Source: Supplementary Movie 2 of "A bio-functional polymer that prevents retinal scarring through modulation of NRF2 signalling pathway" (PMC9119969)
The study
The authors work on proliferative vitreoretinopathy, a scarring complication after retinal detachment surgery in which retinal pigment epithelial (RPE) cells are involved. They test a synthetic polymer in rabbit eyes and in cultured human RPE cells.

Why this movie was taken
It documents the cell-culture model of the disease, without polymer. RPE cells derived from human embryonic stem cells (H9 line) were seeded at 50,000 cells/cm² in an uncoated 24-well plate. After 16–20 h the medium was replaced with medium containing TNF-α and TGF-β1 (10 ng/mL each, together called TNT). Single panel, phase contrast, no fluorescent marker, so grey levels show only cell shape and outlines. Imaged in an incubator time-lapse microscope (IncuCyte ZOOM) at a fixed position. The paper gives one image every 1–2 h for 72 h in total; the file has 32 frames, so the exact frame interval is unsure. No clock or scale bar is visible in the frames supplied.

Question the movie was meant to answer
How do the shape, arrangement and behaviour of RPE cells change over time under TNT treatment, if at all?

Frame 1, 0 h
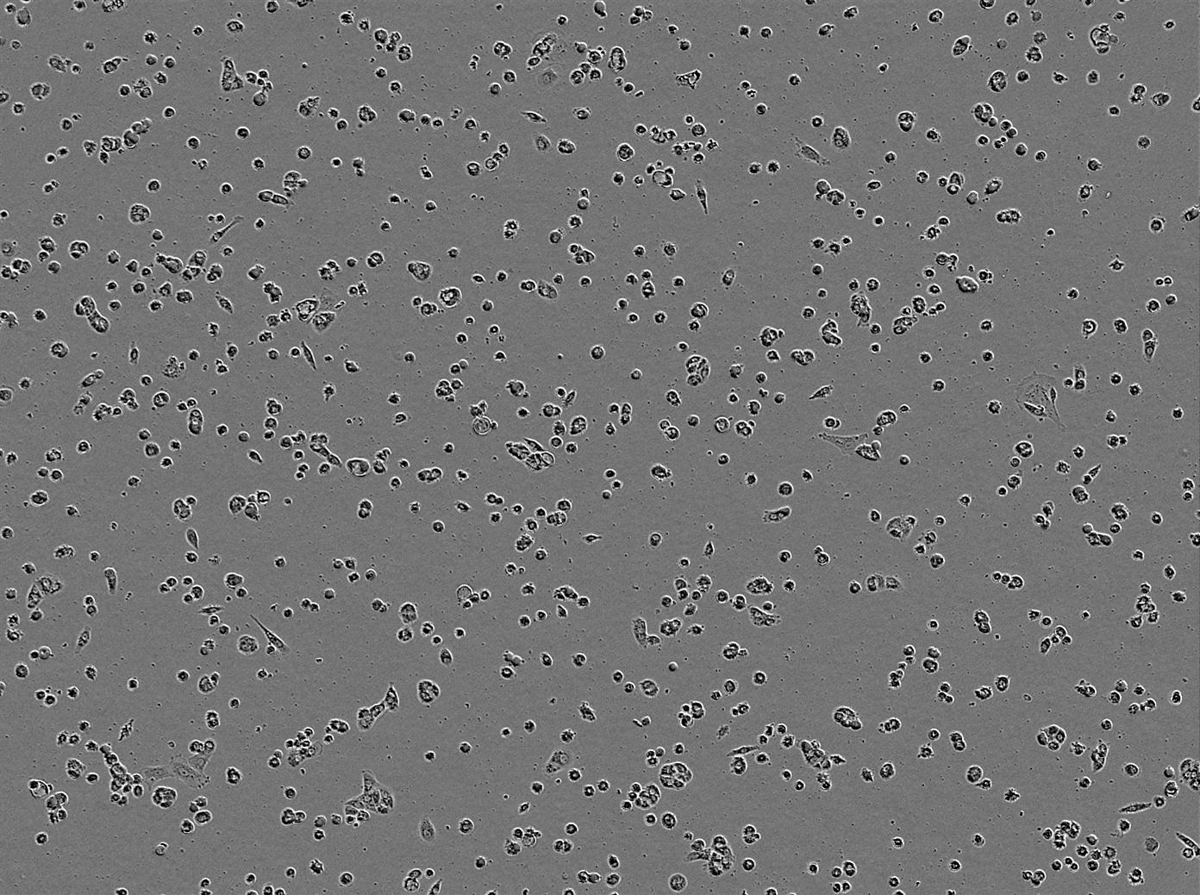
Retinal pigment epithelial cells normally form a quiescent, polarised sheet beneath the photoreceptors, held together by cadherin junctions and tight junctions and anchored to Bruch's membrane. In proliferative vitreoretinopathy, displaced RPE cells lose these contacts and meet inflammatory cytokines. In other work, TGF-β1 acting through SMADs and TNF-α acting largely through NF-κB cooperate to drive epithelial–mesenchymal transition: cells weaken their junctions, build stress fibres, secrete matrix and become migratory and contractile. The experiment asks whether stem-cell-derived RPE takes this path under TNT.

At this point the cells are a dispersed population, not an epithelium. Most are still round and refractile, alone or in small clumps, with wide bare plastic between them, so few have built the adhesions needed to spread. Uncoated plastic offers no deliberately supplied matrix, so attachment probably depends on adsorbed serum proteins, if present, and matrix the cells secrete. Some round cells may be dying or loosely attached; phase contrast cannot separate these from viable cells that have yet to spread. A minority has spread into thin, flat lamellae or drawn out into spindles. This early variety probably reflects uneven attachment, and cannot yet be credited to the cytokines.

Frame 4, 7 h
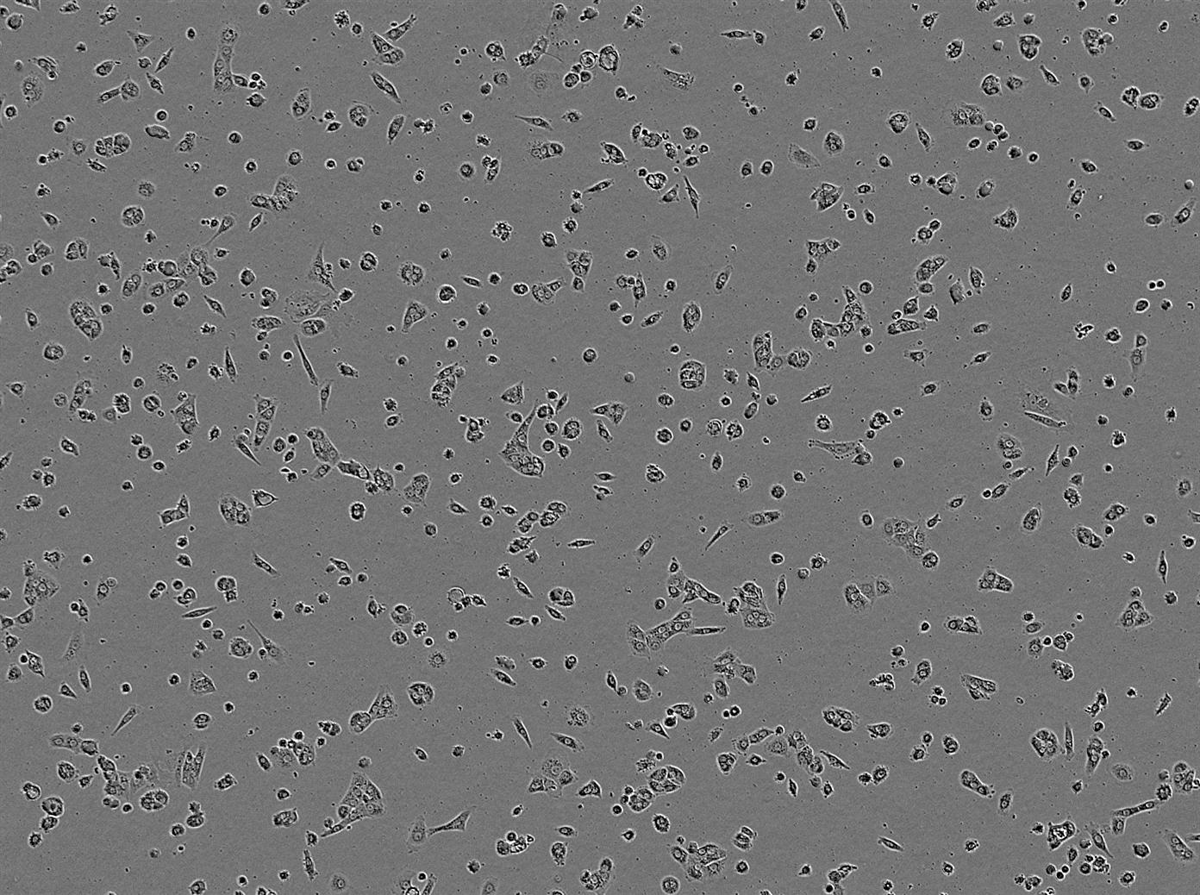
The RPE cells are now attaching and spreading, so many of the round cells were viable and simply late to flatten. Little changes in the first 2 h. By 5–7 h many single cells have become short bipolar spindles, while clumps have flattened into small islands whose nuclei show through the thinned cytoplasm. Spreading of this kind usually needs integrin adhesions that let actin polymerisation push the membrane outward, probably here on matrix the cells have laid down themselves.

Two behaviours coexist: isolated cells polarise along one axis, while clustered cells stay in contact as they spread, and some neighbouring clusters have joined. Cell–cell adhesion therefore has not been broadly lost, and elongation alone is not proof of EMT. Hours are enough for TGF-β1 to raise fibronectin and integrin expression in other cells, so TNT may be helping, but ordinary delayed spreading after seeding would look similar without an untreated control. Many cells remain round.

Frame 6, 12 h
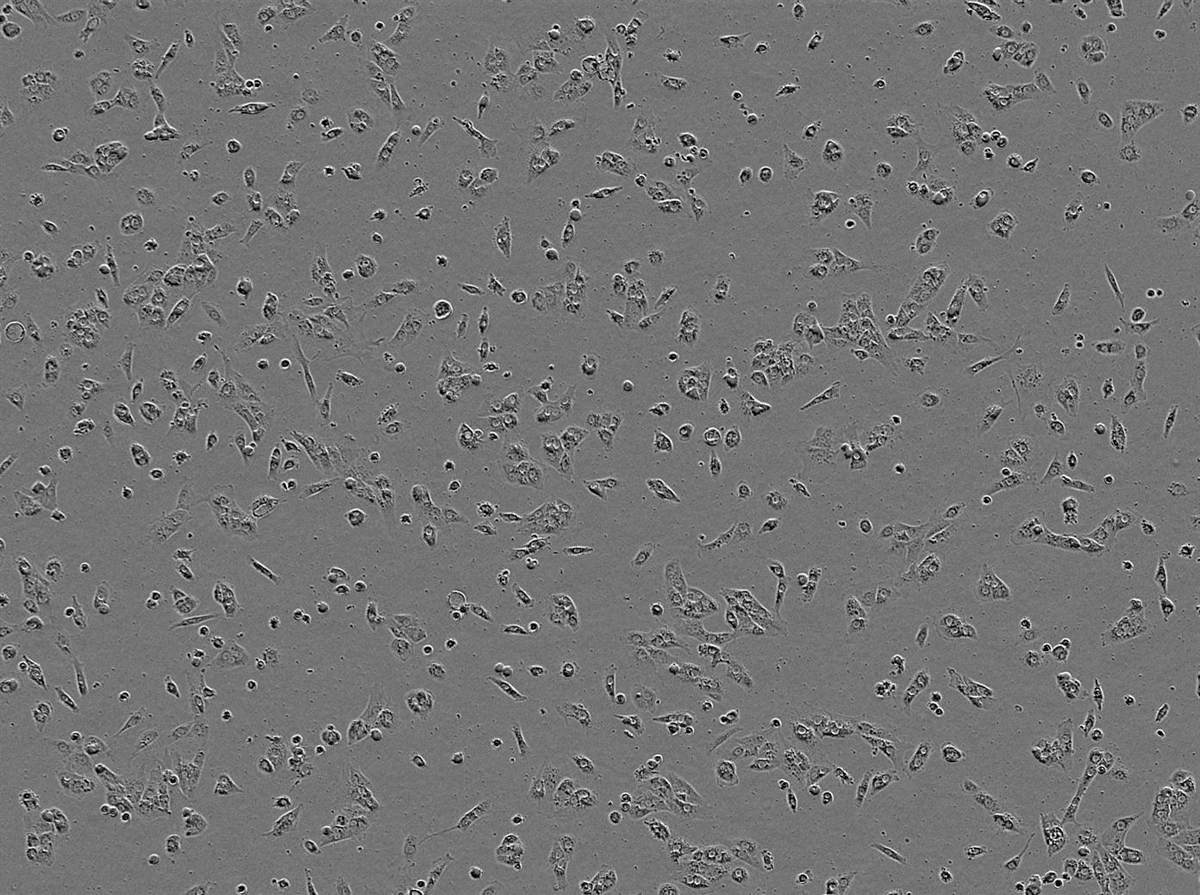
The RPE cells have moved from attaching to active spreading and rearrangement, with more change from 9 to 12 h than in the 2 h before. Many islands now have thin, ragged lamellae and pointed protrusions where they were compact and bright-edged, and a few cells trail long fine processes. These shapes suggest Rac- and Arp2/3-driven protrusion, with tails left where rear adhesions release slowly. Part of the fainter outlines could be a focus shift, but the outlines themselves have changed.

Contacts are being remodelled in both directions: some neighbouring cells and clusters have joined into multicellular strips, while an arched island has reorganised into looser, separate-looking groups. Cells are therefore becoming motile without a general scattering. TGF-β1 and TNF-α have had time to alter transcription of adhesion and matrix genes, so this could be early EMT; spreading and migration on newly deposited matrix would look similar. Scattered small round cells remain unspread, and some are probably dying.

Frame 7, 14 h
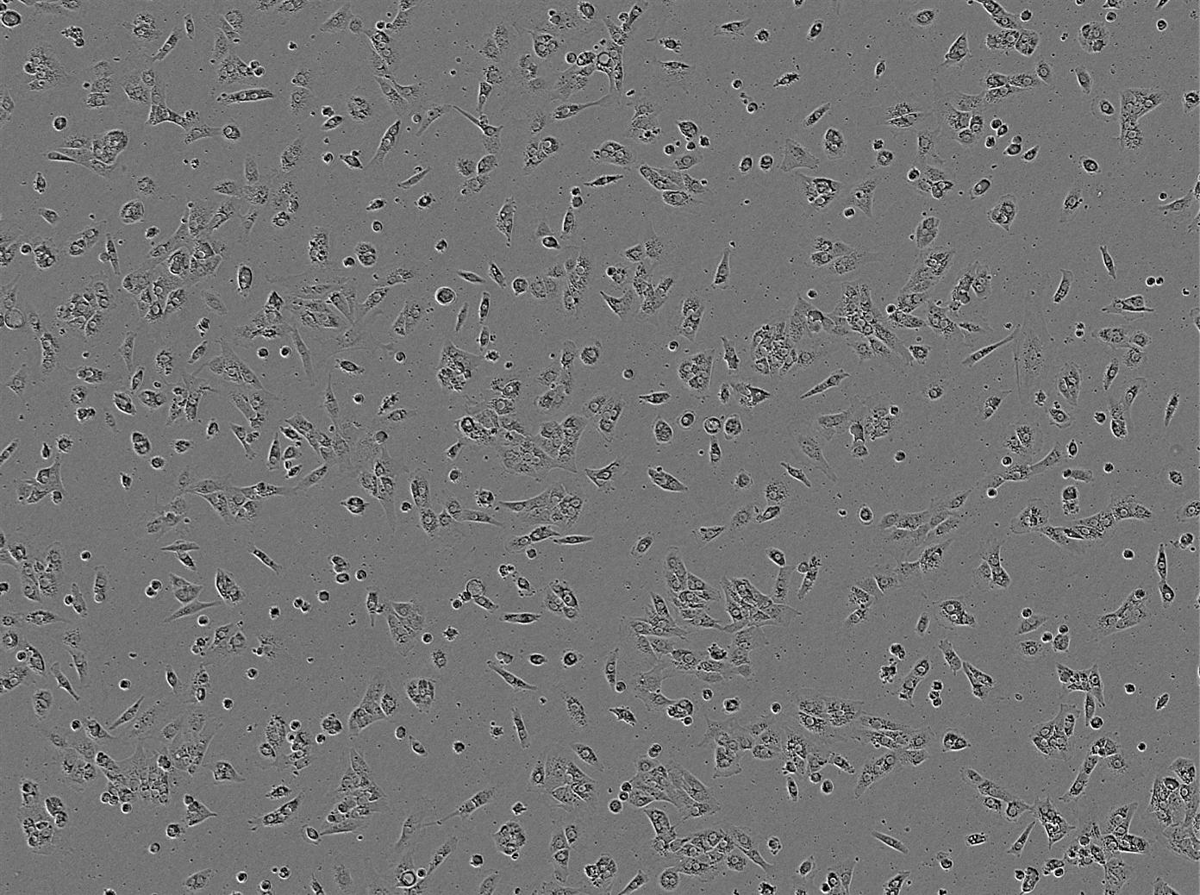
The RPE cells keep spreading and have begun to rearrange as individuals, so their contacts look looser without the islands breaking up overall. In one small cluster, two flattened cells that were touching have drawn apart, one becoming a long, thin cell over bare plastic. A compact pair elsewhere appears to have separated too. Meanwhile, other cells have lined up into end-to-end and side-by-side chains, so adhesion is being exchanged rather than simply lost.

One isolated cell has enlarged into a very broad, thin, elongated sheet. Such flattening usually reflects maturing integrin adhesions under actomyosin tension, and TGF-β1 could be strengthening both through RhoA and SMAD signalling. Phase contrast cannot show stress fibres or cadherin loss, so partial EMT is plausible but unproven. Many neighbours stay small and round, so the response is still uneven from cell to cell.

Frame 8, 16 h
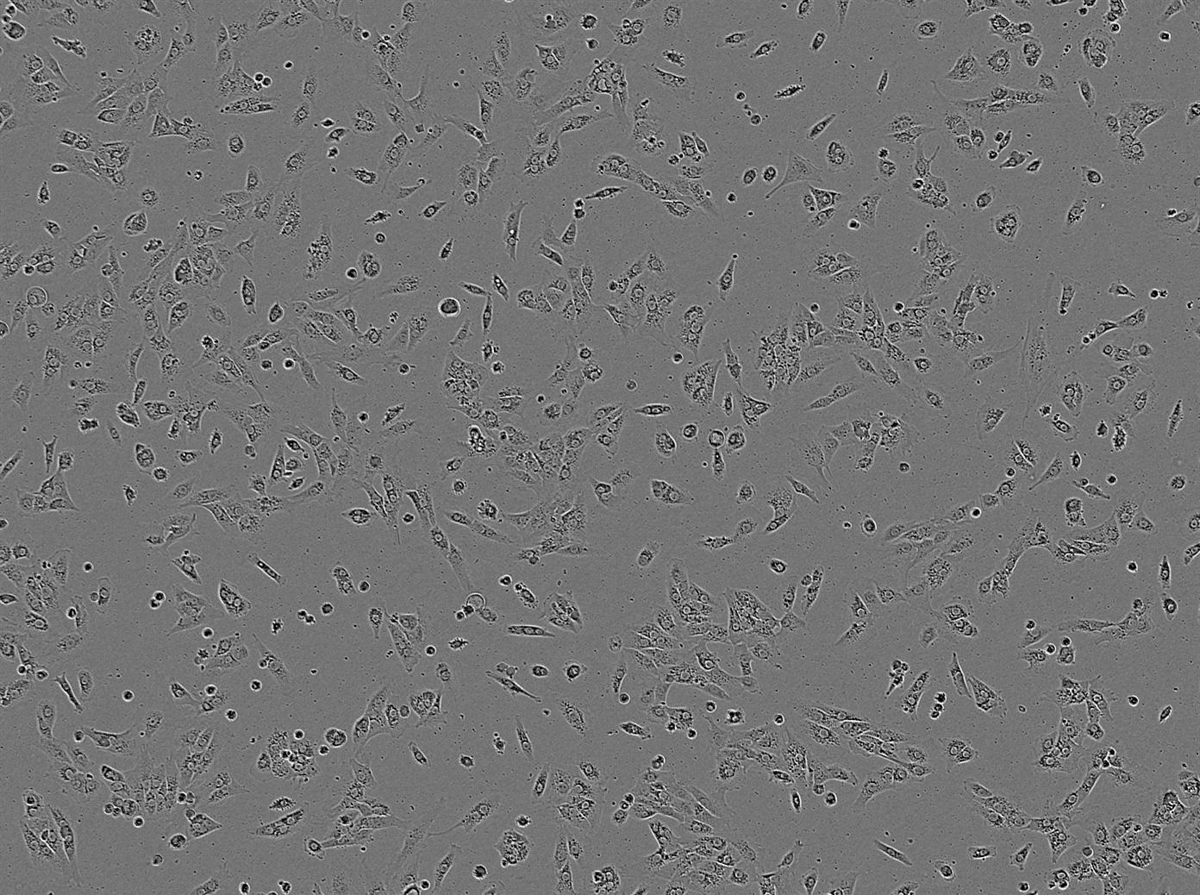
The RPE cells are now extending as connected groups as well as singly. In one short chain, a small cell wedged between its neighbours at 14 h appears to have moved to the tip and drawn out over bare plastic, while the cells behind it stay joined end to end. This resembles leader-and-follower migration, in which a front cell's protrusions pull on followers through retained, probably cadherin-based, contacts.

Nearby, compact clusters that were rounded have opened into fans with pointed lamellae, and the larger islands have flattened so that individual angular cells are easier to make out. Some isolated spindles have lengthened, one gaining a clear tail. Spreading therefore continues with adhesion partly kept, which fits partial EMT better than complete scattering, though untreated spreading cells could do the same.

Round cells persist. A pale, ring-like body beside one small group has kept nearly the same size since 0 h while a cell touching it has spread, so a large vacuole or stable fluid-filled bleb is more likely than a cell dying now.

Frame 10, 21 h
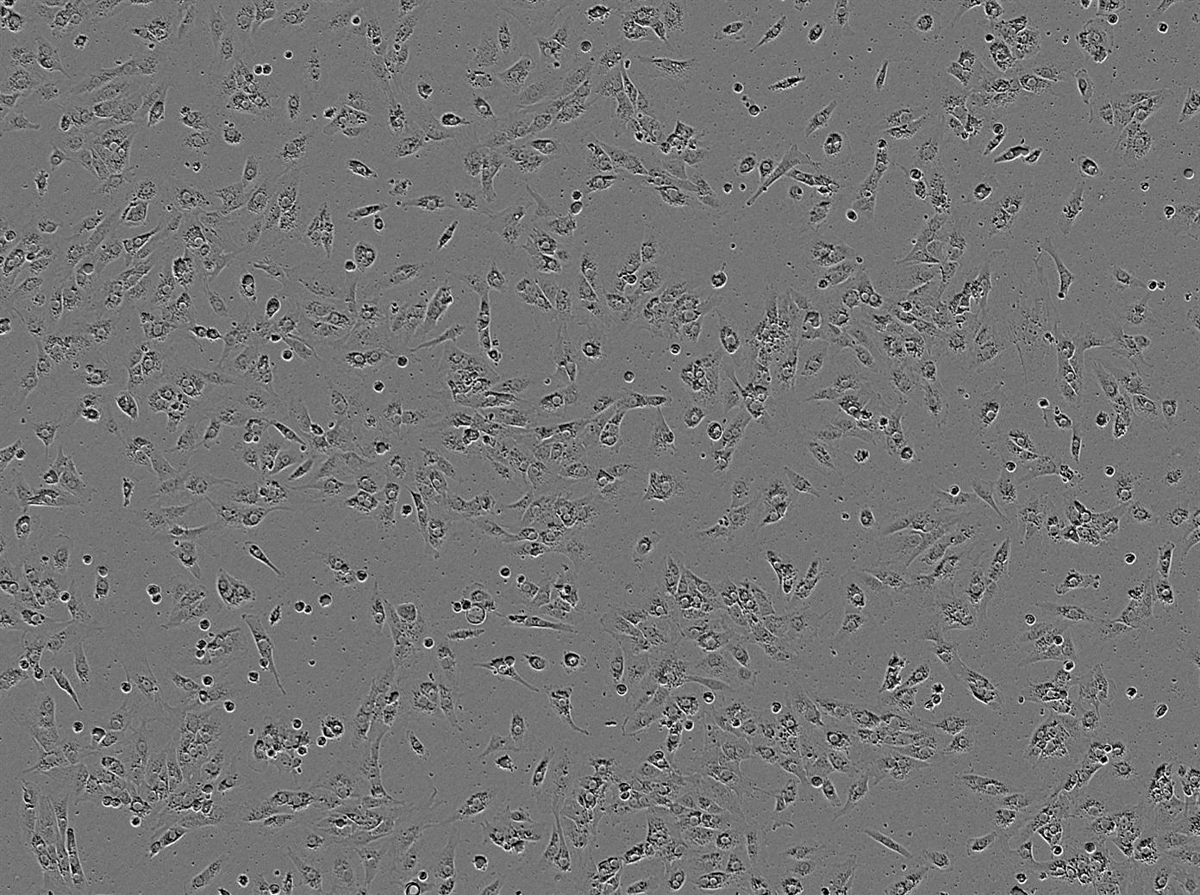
The RPE cells are now visibly migrating and reshaping, while groups rearrange without dispersing. In the central region, two neighbouring islands have been drawn into a looser network, with slender cells aligned side by side and a connected chain reaching over bare plastic. Most of this linking is in place by 19 h, and the aligned cells are more distinct at 21 h. Such alignment suggests tension carried through retained cell–cell contacts, extending the collective movement seen earlier.

Single cells polarise too: an oval cell grows a long thin process between 19 and 21 h, while a stretched pair nearby shortens by 19 h as its long tail withdraws. Extension and withdrawal together imply cycles of actin protrusion, adhesion release and myosin contraction. A fan-shaped cell elsewhere has narrowed into a spindle against its neighbours.

This increasingly mesenchymal shape fits TGF-β1/TNF-α-driven partial EMT, though shape alone cannot prove it. The response remains uneven: many compact or round cells persist. The ring-like body overlies a spread cell at 19 h and has shifted against the round cells beside it by 21 h, which suits a vacuole carried by a living cell.

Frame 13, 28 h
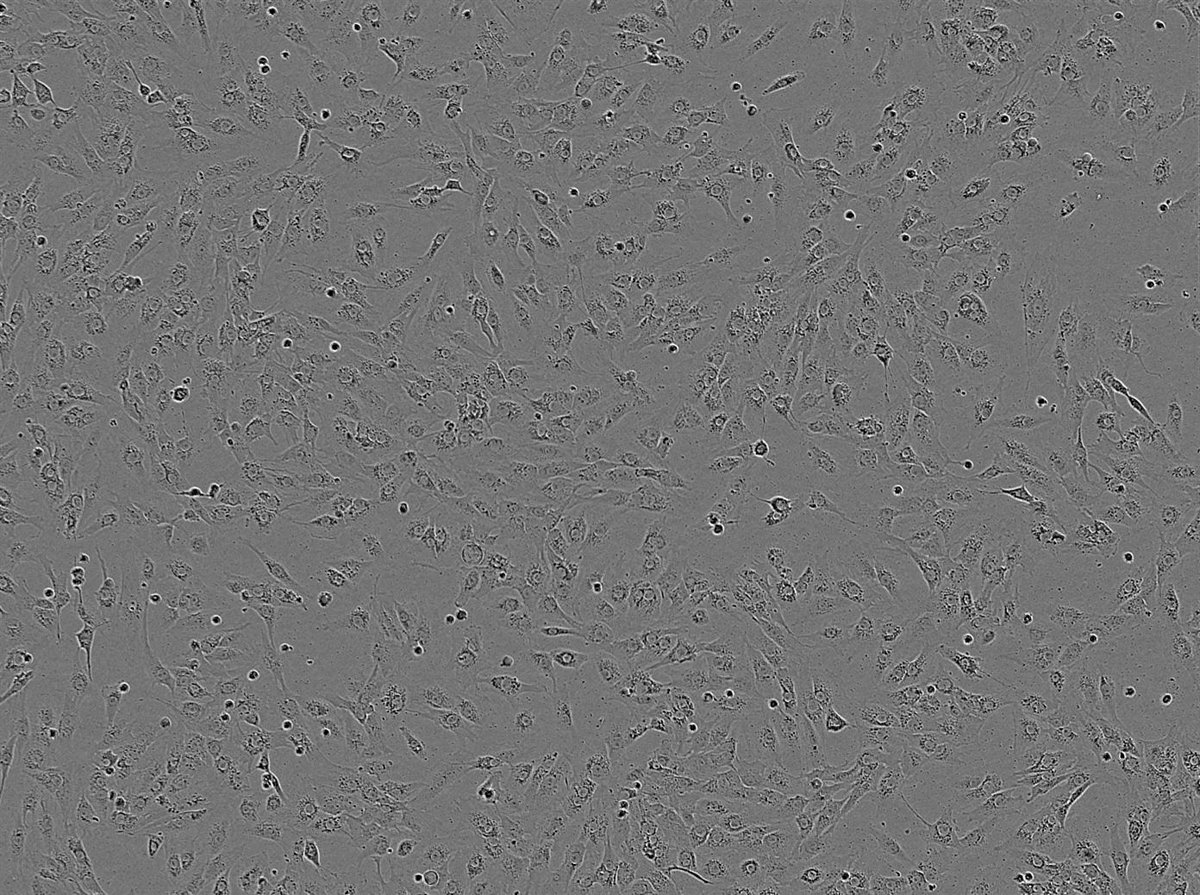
The RPE cells are passing from scattered islands to a thin, nearly continuous network. Between 21 and 26 h most compact clumps open out and many bare gaps narrow as lamellae and fine processes meet; fewer round cells remain. Lower phase contrast fits flattening, though focus may contribute. Unstacking of clumps makes the field look more populated, and division probably adds to it: at 26 h two bright spindles joined at a narrow waist lie where a flattened, tailed cell lay at 23 h, and flat cells have replaced them by 28 h. That sequence fits late cytokinesis followed by re-spreading.

In the central region, cells linked by an arching bridge at 23 h are drawn into a stream of parallel, elongated cells by 26–28 h. Crowding and shared tension could both align them. Contact is therefore increasing as cells become more fibroblast-like, which still favours partial EMT or simple spreading over scattering.

By 28 h a few cells stand out as bright, angular bodies with thin processes. They could be rounding up or re-spreading around division, or contracting locally.

The ring-like body persists at much the same size and has moved further, as a large vacuole in a migrating cell would.

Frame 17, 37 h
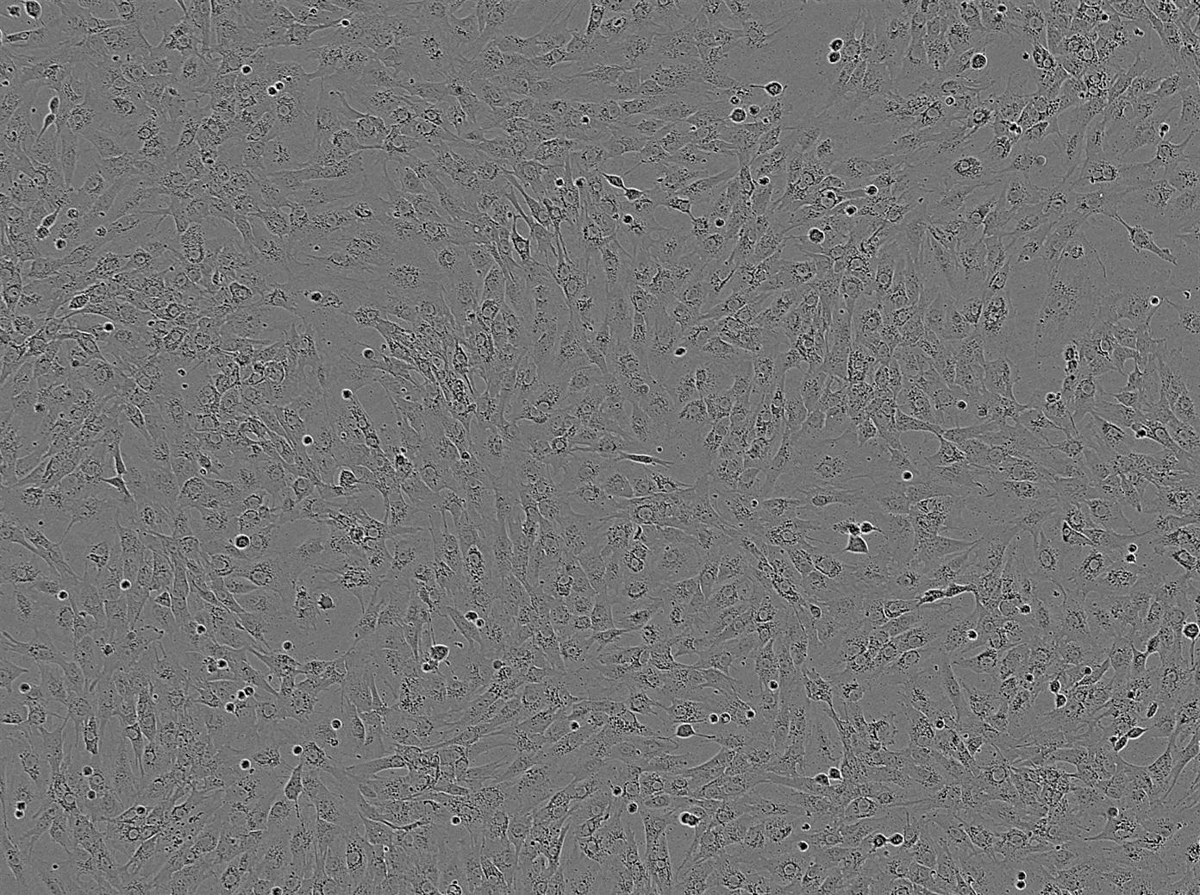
The RPE cells are closing into a nearly confluent, fibroblast-like layer and organising into locally aligned streams instead of a cobblestone epithelium. Through the centre, loosely spaced spindles pack into a diagonal dense strand, evident by 35 h and clearer at 37 h, with thinner, sparser areas beside it. Crowding can align elongated cells, and actomyosin tension passed through contacts and shared matrix could gather them into strands. Such gathering would suit the contractile behaviour expected in PVR, but no sustained retraction of the layer is visible.

Some cells still round up briefly. The bright angular pair seen at 28 h is gone by 30 h. Between 35 and 37 h a new trio appears beside a gap, two small rounded cells touching a larger angular one, and nearby two bright spindles lie joined end to end, like the pair at 26 h. Division probably explains at least the joined pairs and would add to crowding; brief contraction or partial detachment could explain others, and 2 h sampling cannot exclude death in some round cells. A slit between stretched cells at 35 h has largely closed by 37 h, so the layer still repairs small openings. Partial EMT remains plausible.

